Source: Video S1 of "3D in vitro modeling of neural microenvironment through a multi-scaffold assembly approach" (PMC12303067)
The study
The authors bioprint NE-4C neural stem cells in a soft gelatin methacryloyl (GelMA) hydrogel onto a melt-electrowritten scaffold of parallel polycaprolactone microfibres. Each hybrid construct has two lateral strips of cell-laden hydrogel and a central compartment of aligned fibres. Retinoic acid is used to induce differentiation, and the authors examine how the cells behave in this setting.

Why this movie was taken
It is the functional test of the hybrid constructs, 21 days after retinoic acid induction. Live cells were loaded with the calcium indicator Fluo-4 AM (brighter when calcium rises) and filmed by confocal microscopy at 37 °C; no stimulus is described. The methods give recordings of 5 min; the frame interval and playback speed are not stated, and no clock is printed. Single panel, false-coloured by fluorescence intensity (apparently dark blue for low, through purple and orange, to yellow-white for high). Fibres and compartments are not labelled in the frames. Scale bar 100 µm.

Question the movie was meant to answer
Does the calcium signal of cells in the construct change over time without stimulation, and if so, where and in what pattern?

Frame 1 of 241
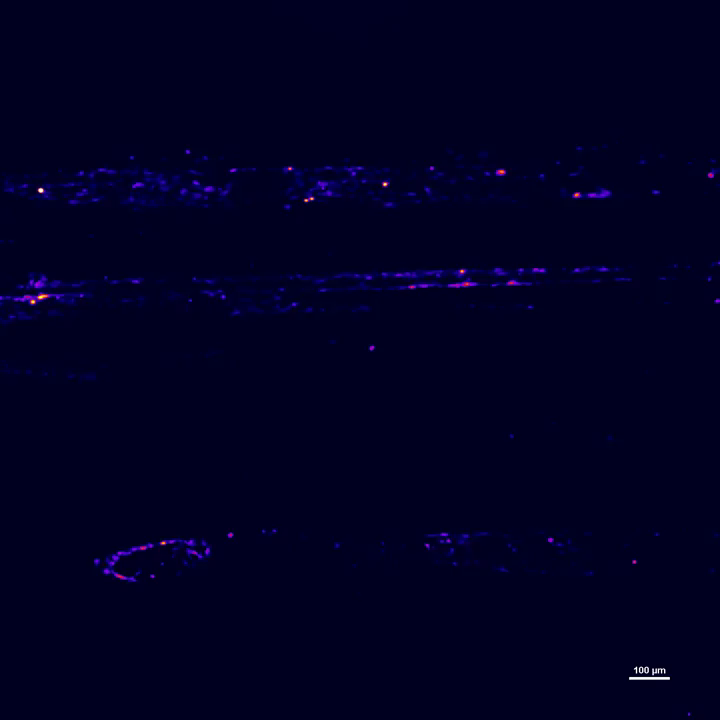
NE-4C neural stem cells exposed to retinoic acid are known to become neurons first and glia later, so by day 21 this construct probably holds a mixture of both alongside remaining progenitors. Such cells keep cytosolic calcium low by pumping it out or into the endoplasmic reticulum. Immature neurons raise it briefly when depolarisation opens voltage-gated calcium channels, while progenitors and glia more often release it from stores through IP3 receptors. Fluo-4 reports either route without identifying it, and the recording asks whether cells do this unprompted, alone or together.

At the start, most loaded cells sit at low signal and only a scattered few are bright, so there is no sign of the whole population being active at once. The cells are organised along the construct's long axis: a broad, loose band, a pair of narrow, nearly parallel rows that probably follow microfibres, and a sparser population farther away that includes an oval rim of cells around a dim interior, perhaps the edge of a gel pocket or cell cluster. Elongated signals within the rows suggest stretched cells or processes. A bright cell could be mid-transient, heavily dye-loaded or damaged with lasting calcium overload; only its change over time can separate these.

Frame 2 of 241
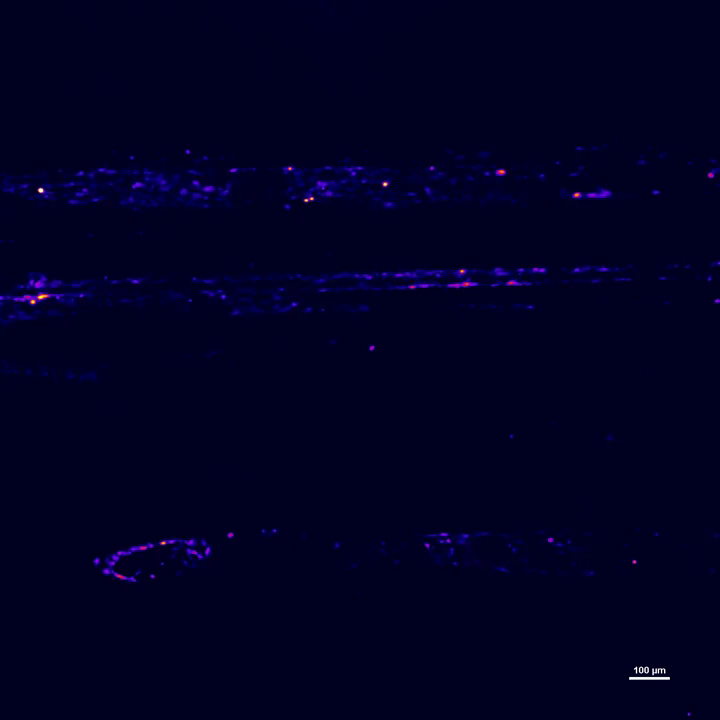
The cells hold their calcium steady over this single frame step: the same scattered cells stay bright in the broad band, along the paired rows and on the oval rim, and no quiet cell clearly switches on. The slight differences among the dimmest cells are no larger than frame-to-frame flicker or video compression would give, so they are not evidence of transients.

That steadiness says little yet about what keeps the bright cells bright. Fluo-4 signals from neuronal firing typically rise within a fraction of a second and decay over a second or so, while store-release waves in progenitors and glia can last many seconds. If the 241 frames span the full five-minute recording, one step is a little over a second, long enough to catch the onset of a fast transient but too short to tell a slow one from heavy dye loading or lasting calcium overload.

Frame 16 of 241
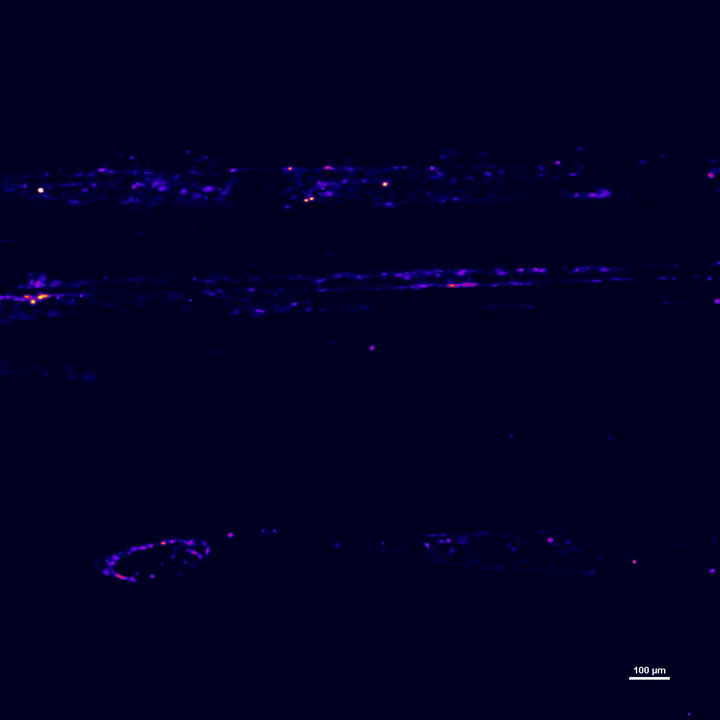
Individual cells are now raising and clearing calcium without any stimulus, each on its own schedule. In the broad band, two cells that started bright are mostly recovered by frames 11 to 13, so they were caught in transients and their calcium clearance works; the one near the band's end still gains signal until frame 4. More than a dozen other band cells rise at different times. In the paired rows, a stretch of the lower row peaks near frame 7 while a spot farther along dims, and a cell in the bright cluster at one end of the rows peaks at frame 12. Across the construct, a cell at the far end of the sparse population peaks at frame 15. No wavefront links these events, so they look local and asynchronous.

The oval takes part too: rim cells peak near frames 3 and 7, an interior cell peaks near frame 11, and the outer-tip cell fades.

If the frames span five minutes, the band recoveries take about ten seconds. That suits IP3-driven store release in progenitors or glia, but a burst of neuronal firing could also produce it.

Several of the brightest compact cells, including a close pair in the broad band, show no transient, so heavy dye loading or lasting calcium overload is now likelier for them.

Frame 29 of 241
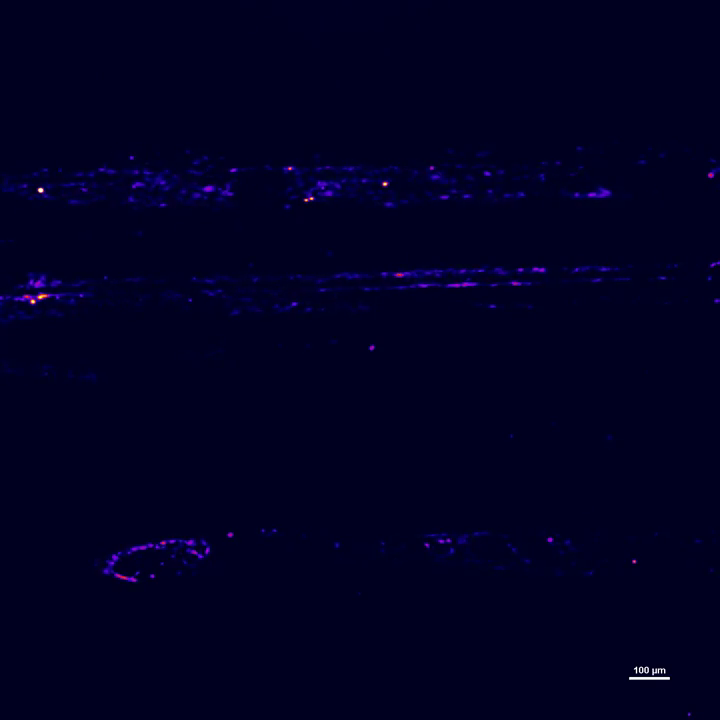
Calcium transients keep arising in different cells, now including one caught almost whole. A stretch of the upper paired row begins to rise around frame 24, peaks near frame 27 and is already falling at frame 29. If the frames span five minutes, that climb takes a few seconds, slow for a single action potential. Store release through IP3 receptors, or a burst of spikes summing in the dye, would fit better.

A spot on the lower row, roughly 280 µm farther along, also peaks at frame 27 and has lost most of its rise by 29, while the lower-row stretch active earlier declines. Nothing visibly travels between the two spots, and one coincidence cannot show coupling.

A cell beside the rows and one in the broad band return towards baseline by about frame 20, as other band cells rise later. On the oval, one rim cell peaks near frame 21 and the cell at the tip of the lower arc near frame 25, so the rim is as active as the band. The population thus turns over its active members asynchronously. The close bright pair still shows no transient, further favouring dye loading or lasting overload there.

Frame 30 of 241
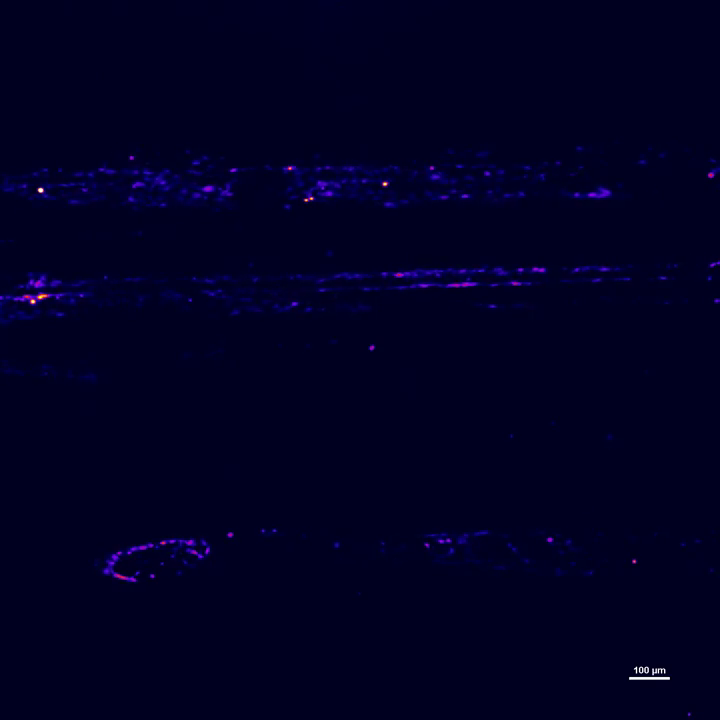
The stretch of the upper paired row caught mid-transient goes on clearing its calcium: its Fluo-4 signal drops again in this single step, yet stays above most of its neighbours. Recovery has therefore lasted about three steps since the peak, a few seconds if the frames span five minutes. Pumps returning calcium to the endoplasmic reticulum and out across the plasma membrane probably drive this fall, but its pace alone still cannot separate store release from a burst of spikes.

The lower-row spot that peaked at the same frame had already lost most of its rise by frame 29 and now holds what remains. The two sites thus peaked together but are finishing their recovery differently, which leaves a shared event neither shown nor excluded. Meanwhile a small cell at the outer edge of the broad band and a cell on the oval rim both gain signal clearly in this step, each probably in the rising phase of its own transient. Faint changes among the dimmest cells are within compression flicker, and the brightest compact cells show no transient.

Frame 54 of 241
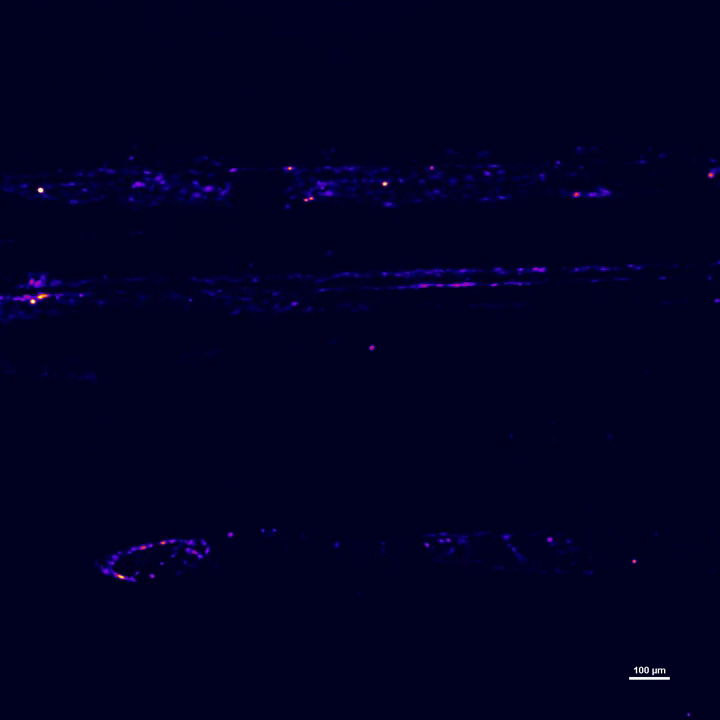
This is the busiest interval so far, with about sixty distinct transients spread over the construct. Along the oval's upper arc, a cell climbs steeply from frame 35 and stays high until about 50, a neighbour about 50 µm away rises more slowly to frame 44, and the next one flares only at frames 44 to 47. On the lower arc a cell peaks near frame 52 and is starting to fade at 54. Durations on one rim thus range from a few seconds to about twenty if the frames span five minutes.

Along the lower paired row, two stretches about 80 µm apart rise within two frames of each other to peak at frame 44, and smaller spots between and beyond them follow at 48 to 52. ATP or gap-junction signalling could do this, but the order is not a simple sweep and chance overlap fits too. An upper-row spot flares briefly near frame 42.

The cell near the band's end, active at the start, fires again: its signal jumps within a single step at frame 51 and is falling by 54, a rise fast enough for voltage-gated entry. The row-end cluster cell and the far sparse cell also repeat, at frames 37 and 40, both 25 frames after their first peaks. The close bright pair is dimming slowly without transients.

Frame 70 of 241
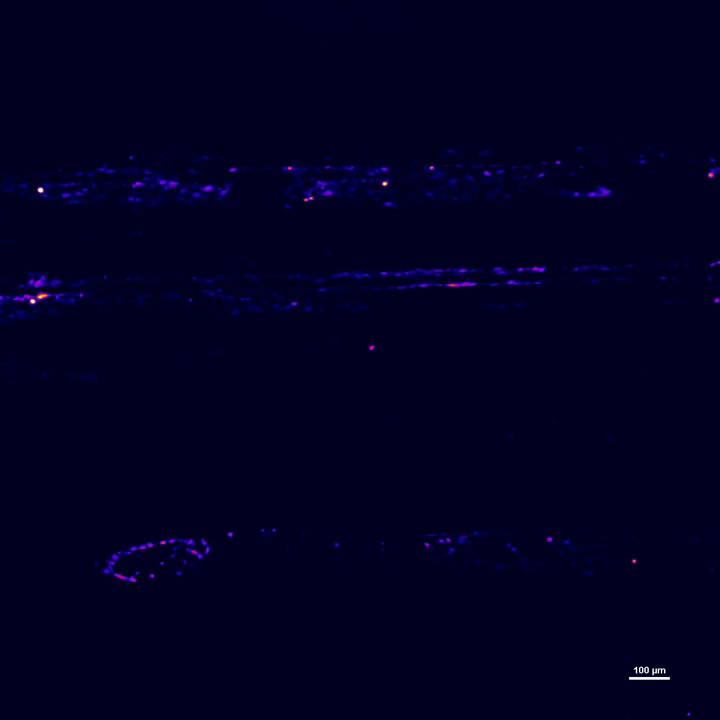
A cell within the broad band completes a whole transient in this interval: its calcium rises steeply from frame 60, peaks near frames 63 to 64, and is close to baseline by frame 70. If the frames span five minutes, that is roughly 10 to 15 seconds. Such a rounded event suits IP3-driven store release in a progenitor or glial cell, though neurons can show equally slow store-driven events (PMC3893197). A cell about 60 µm farther along is already raised before it, and one beyond that jumps only at frame 68, so no clear relay links them.

The cell near the band's end goes on clearing and is near baseline by frame 61, and the active cell on the rim's lower arc fades by about 62. At the tip of that arc another cell peaks at frame 66, and a cell inside the lower part of the oval fires for only two to three frames around 68. Part of the lower paired row peaks at frames 67 to 68 and is already falling at 70.

The row-end cluster cell and the far sparse cell fire a third time, at frames 62 and 66. Each has kept an interval of about 25 frames, roughly 31 seconds, which suggests a cell-autonomous oscillator such as repeated store release and refilling.

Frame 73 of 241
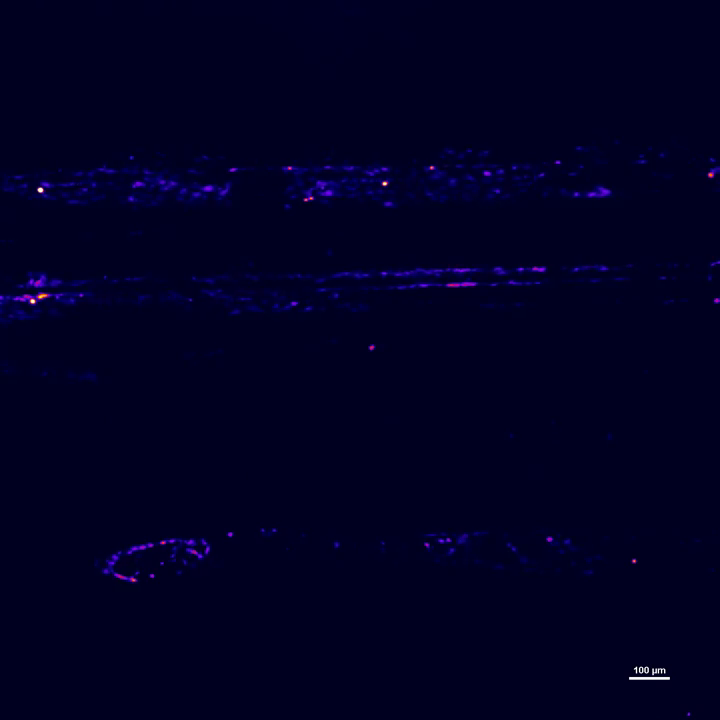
The active stretch of the lower paired row is finishing its recovery. Its Fluo-4 signal peaked two to three steps before frame 70 and has lost much of its rise by 73, so release or entry has stopped outpacing the pumps within several seconds if the frames span five minutes. The raised signal does not visibly travel along the row, so this segment could be one elongated cell or a few adjoining ones.

At the tip of the oval's lower arc, the cell that peaked at frame 66 climbs again, a clear second rise only about seven frames after the first. Two responses that close suit a burst-like pattern, either renewed release before the stores are empty or a second round of channel entry. The band cell that completed its transient stays quiet, so it shows no immediate repeat. Faint changes among dim cells remain within compression flicker. The brightest compact cells show no transient.

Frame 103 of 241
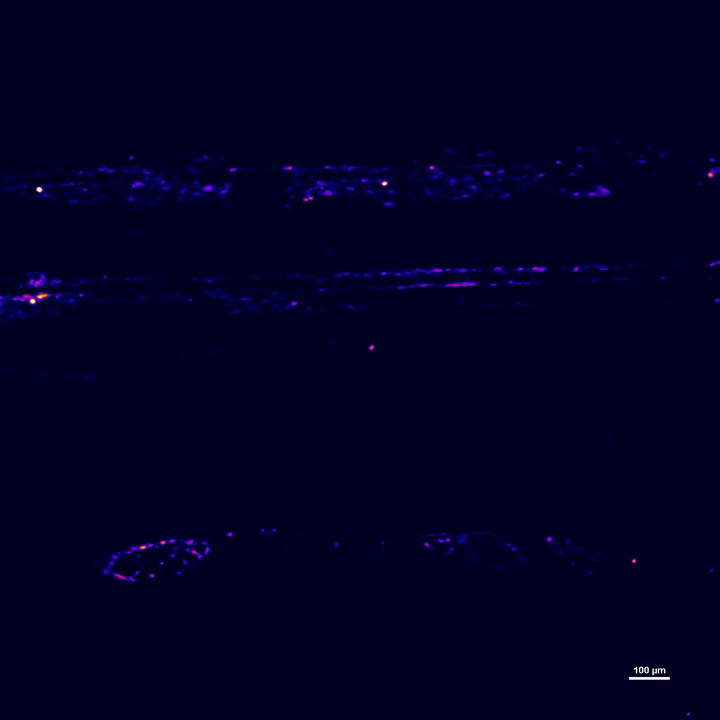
The lower paired row responds again close to the stretch that was active before. The earlier response is cleared by about frame 78, and a second peaks at frames 90 to 92 and is gone by 96 to 98. If the frames span five minutes, about 29 seconds separate the peaks. The second is centred about 5 to 6 pixels' worth of tissue, some 12 µm, from the first, where the response at frame 44 also lay, so two adjoining cells or two parts of one long cell may be taking turns. Full recovery between peaks argues against calcium overload here.

On the oval rim, the upper-arc cell that was active near frame 37 becomes strongly active again, peaking near frame 100. The second rise at the lower-arc tip has cleared. A cell at the broad band's inner edge rises around frames 80 to 92 with its peak at 85, and a compact cell at the outer edge peaks near 86. The row-end cluster cell fires a fourth time at frame 83, still roughly on its own interval.

These sites peak at different times with no wave linking them, so activity remains local while individual cells recur.

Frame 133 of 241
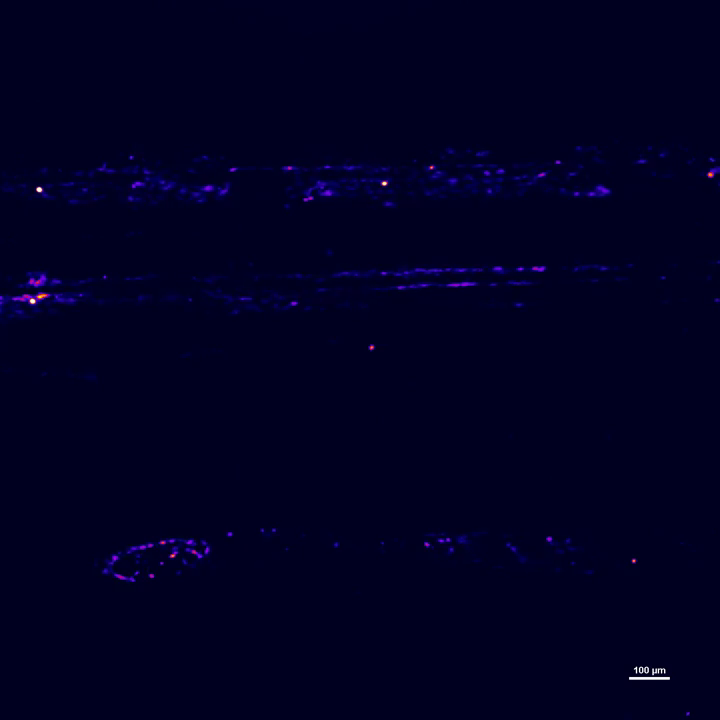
Cells in the construct keep passing calcium activity among different members, and several are repeating. On the oval rim, the upper-arc cell active at frame 103 clears its calcium, and a neighbour along the arc peaks at frame 112. Inside the rim, the low interior cell fires its second short transient at frame 106, and another interior cell rises sharply within one step at frame 131 and is strongly active at 133. Successive activity alone does not prove that a signal passed between them.

Near the broad band's end, the cell that fired at frame 51 does so again: it jumps at frame 113, weakens by 118 and is near baseline by 123, about ten seconds if the frames span five minutes. The compact cell at the band's outer edge has a transient of similar length, peaking at frame 126 on a signal that had already crept up, and it is falling by 132. The row-end cluster cell and the far sparse cell fire near frames 109 and 104.

Such repeats in single cells, without a shared rhythm, suit cell-autonomous cycles of release and refilling better than network bursts. Events are becoming fewer, and the paired rows are quieter than before.

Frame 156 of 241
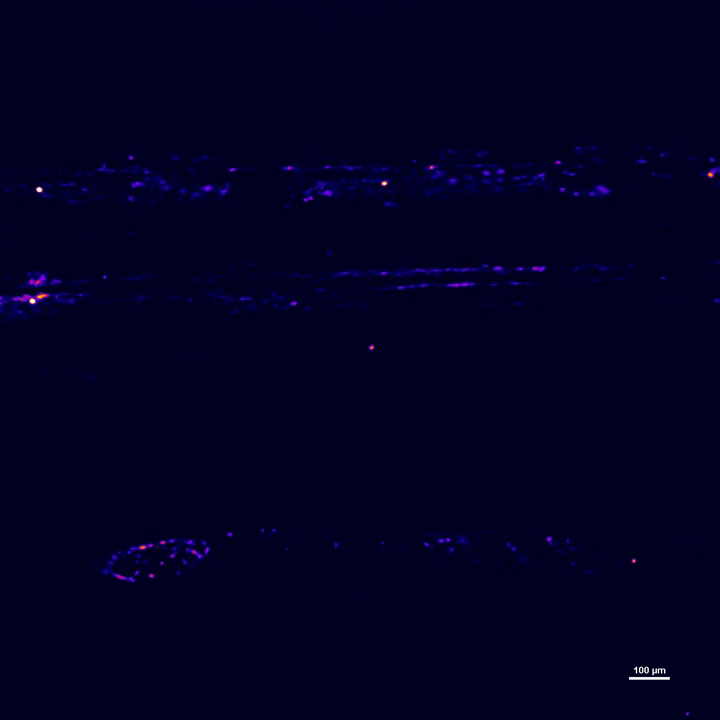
Cells in the construct keep clearing old calcium signals while fewer start new ones, and the events remain local. The active cell inside the oval rim loses most of its signal by about frame 137, roughly five seconds if the frames span five minutes, so its clearance is intact. On the upper arc, the same rim cell that was active near frames 37 and 100 becomes strongly active a third time by frame 156. Its peaks lie about 60 frames apart, some 70 to 80 seconds, so a slow cycle of its own explains its timing better than a relay from the interior cell.

In the broad band, an elongated cell near its far end fades early, and a small cell nearby rises around frame 152. A spot on the lower paired row also brightens near frame 152 and weakens by 156, without visibly recruiting the row. The far sparse cell fires again at frame 143, after a longer gap than before.

The compact cell at the band's outer edge has finished its transient by about frame 135 and then holds a steady, moderately raised level, which need not reflect continuing calcium entry.

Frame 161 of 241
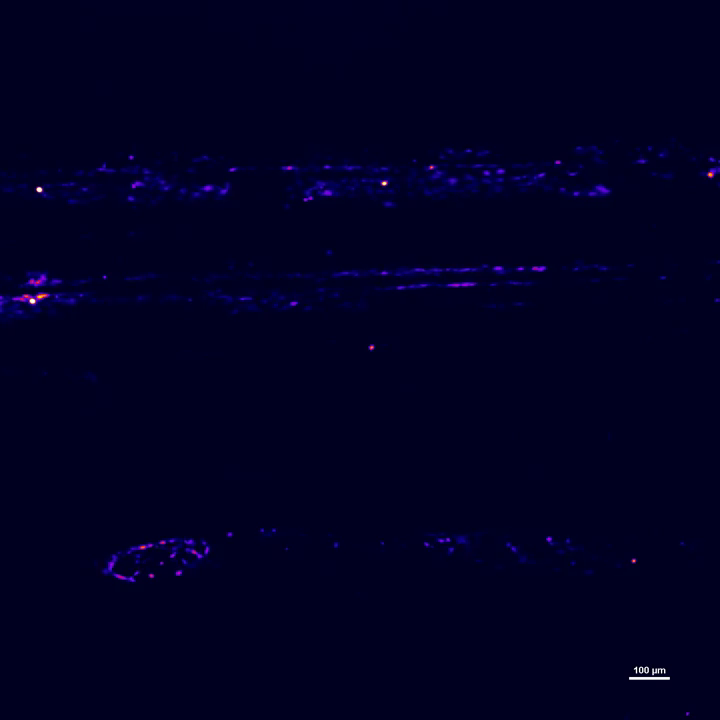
Calcium activity around the oval involves two cells at once. The upper-arc cell that was strongly active at frame 156 has begun to clear its calcium but stays above its neighbours. Meanwhile, the low interior cell, opposite that arc, climbs from baseline to a distinct Fluo-4 signal over the last two frames, its third such event after frames 68 and 106. If the frames span five minutes, that rise takes about two and a half seconds, which would fit IP3-driven release or summed firing. The cells lie about 100 µm apart and nothing visibly travels between them. The interior cell's own recurrence explains its timing without a relay.

The paired rows hold their calcium steady along their middle stretch, as do most cells in the broad band, but in the bright cluster at one end of the rows the recurrent cell rises again. Small gains among the dimmest cells are spread widely and could be compression flicker, so they do not show joint activation. The brightest compact cells still show no transient.

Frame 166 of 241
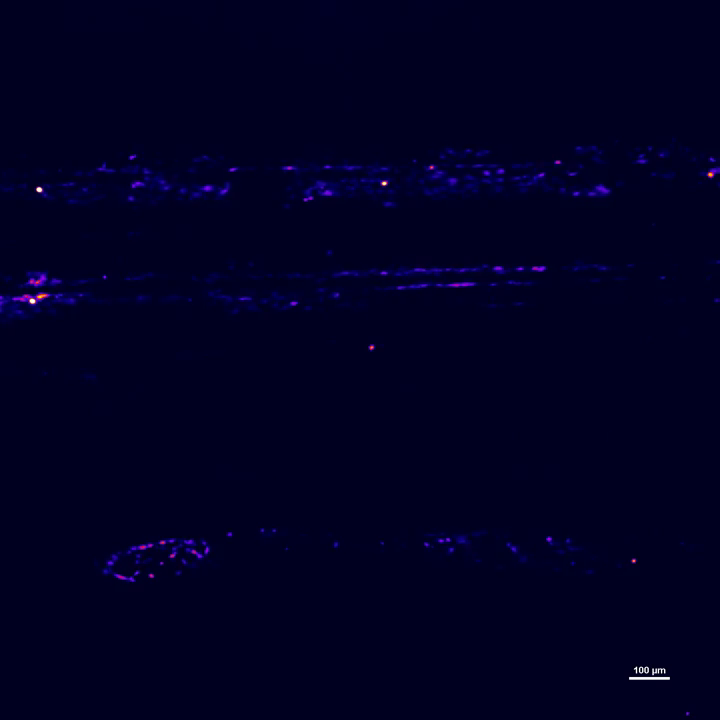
Calcium activity inside the oval changes hands again. The low interior cell that rose just before frame 161 is back at baseline by about frame 163. If the frames span five minutes, its whole event lasted about five seconds, so release was brief and reuptake or extrusion effective. The upper-arc cell keeps recovering, while the interior cell that fired near frame 132, roughly 45 µm from the one that just cleared, becomes brighter again. This closeness in time would allow paracrine ATP or gap-junction signalling, but no spread is visible between the cells, and chance timing in an active cluster explains it equally well.

Beside the paired rows, a small cell in the loose group continuing the lower row begins to raise calcium around frame 164 and is modestly raised at 166. Its neighbours do not clearly join, so this too looks cell-autonomous. One spot within the lower paired row itself, active once before near frame 49, also rises by 166. Most of the broad band holds steady, and the brightest compact cells show no transient.

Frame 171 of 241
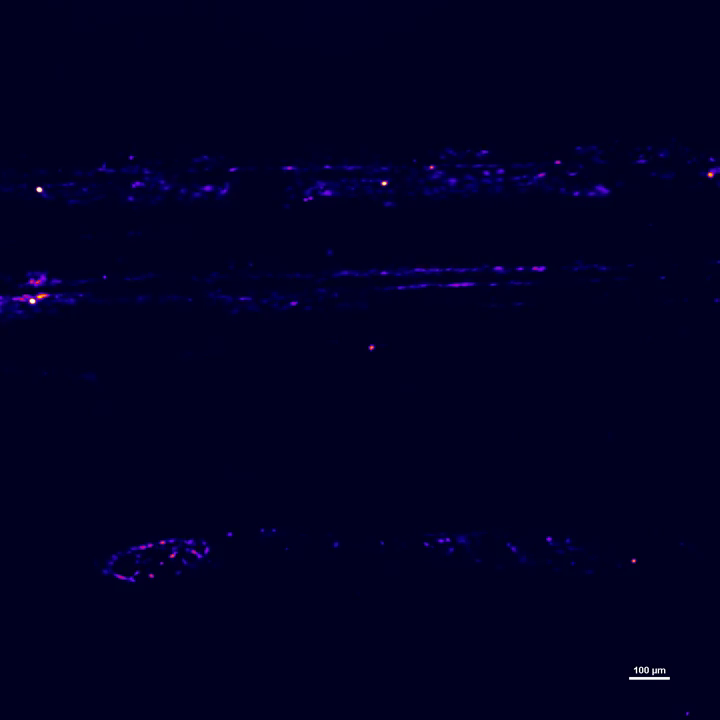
The small cell in the loose group continuing the lower paired row, raised at frame 166, has now cleared its calcium. Its Fluo-4 signal falls over the next few frames and is close to background by 170 to 171. Counting from its onset near frame 164, the event lasted under ten seconds if the frames span five minutes. Brief store release or a short burst of channel-mediated entry, followed by effective pumping, would fit. Its neighbours do not rise as it recovers, which supports activity confined to that cell.

Inside the oval, the interior cell that brightened by frame 166 climbs further and is near its peak at 170, outlasting the brief event in its neighbour, while the upper-arc cell continues to decline. Cells within one cluster therefore differ in how long they hold calcium up, perhaps because release, entry or clearance differs between cell types. A cell at the broad band's outer edge starts a distinct transient of its own by frame 171. The spot on the lower row that rose by 166 is falling, and the brightest compact cells show no transient.

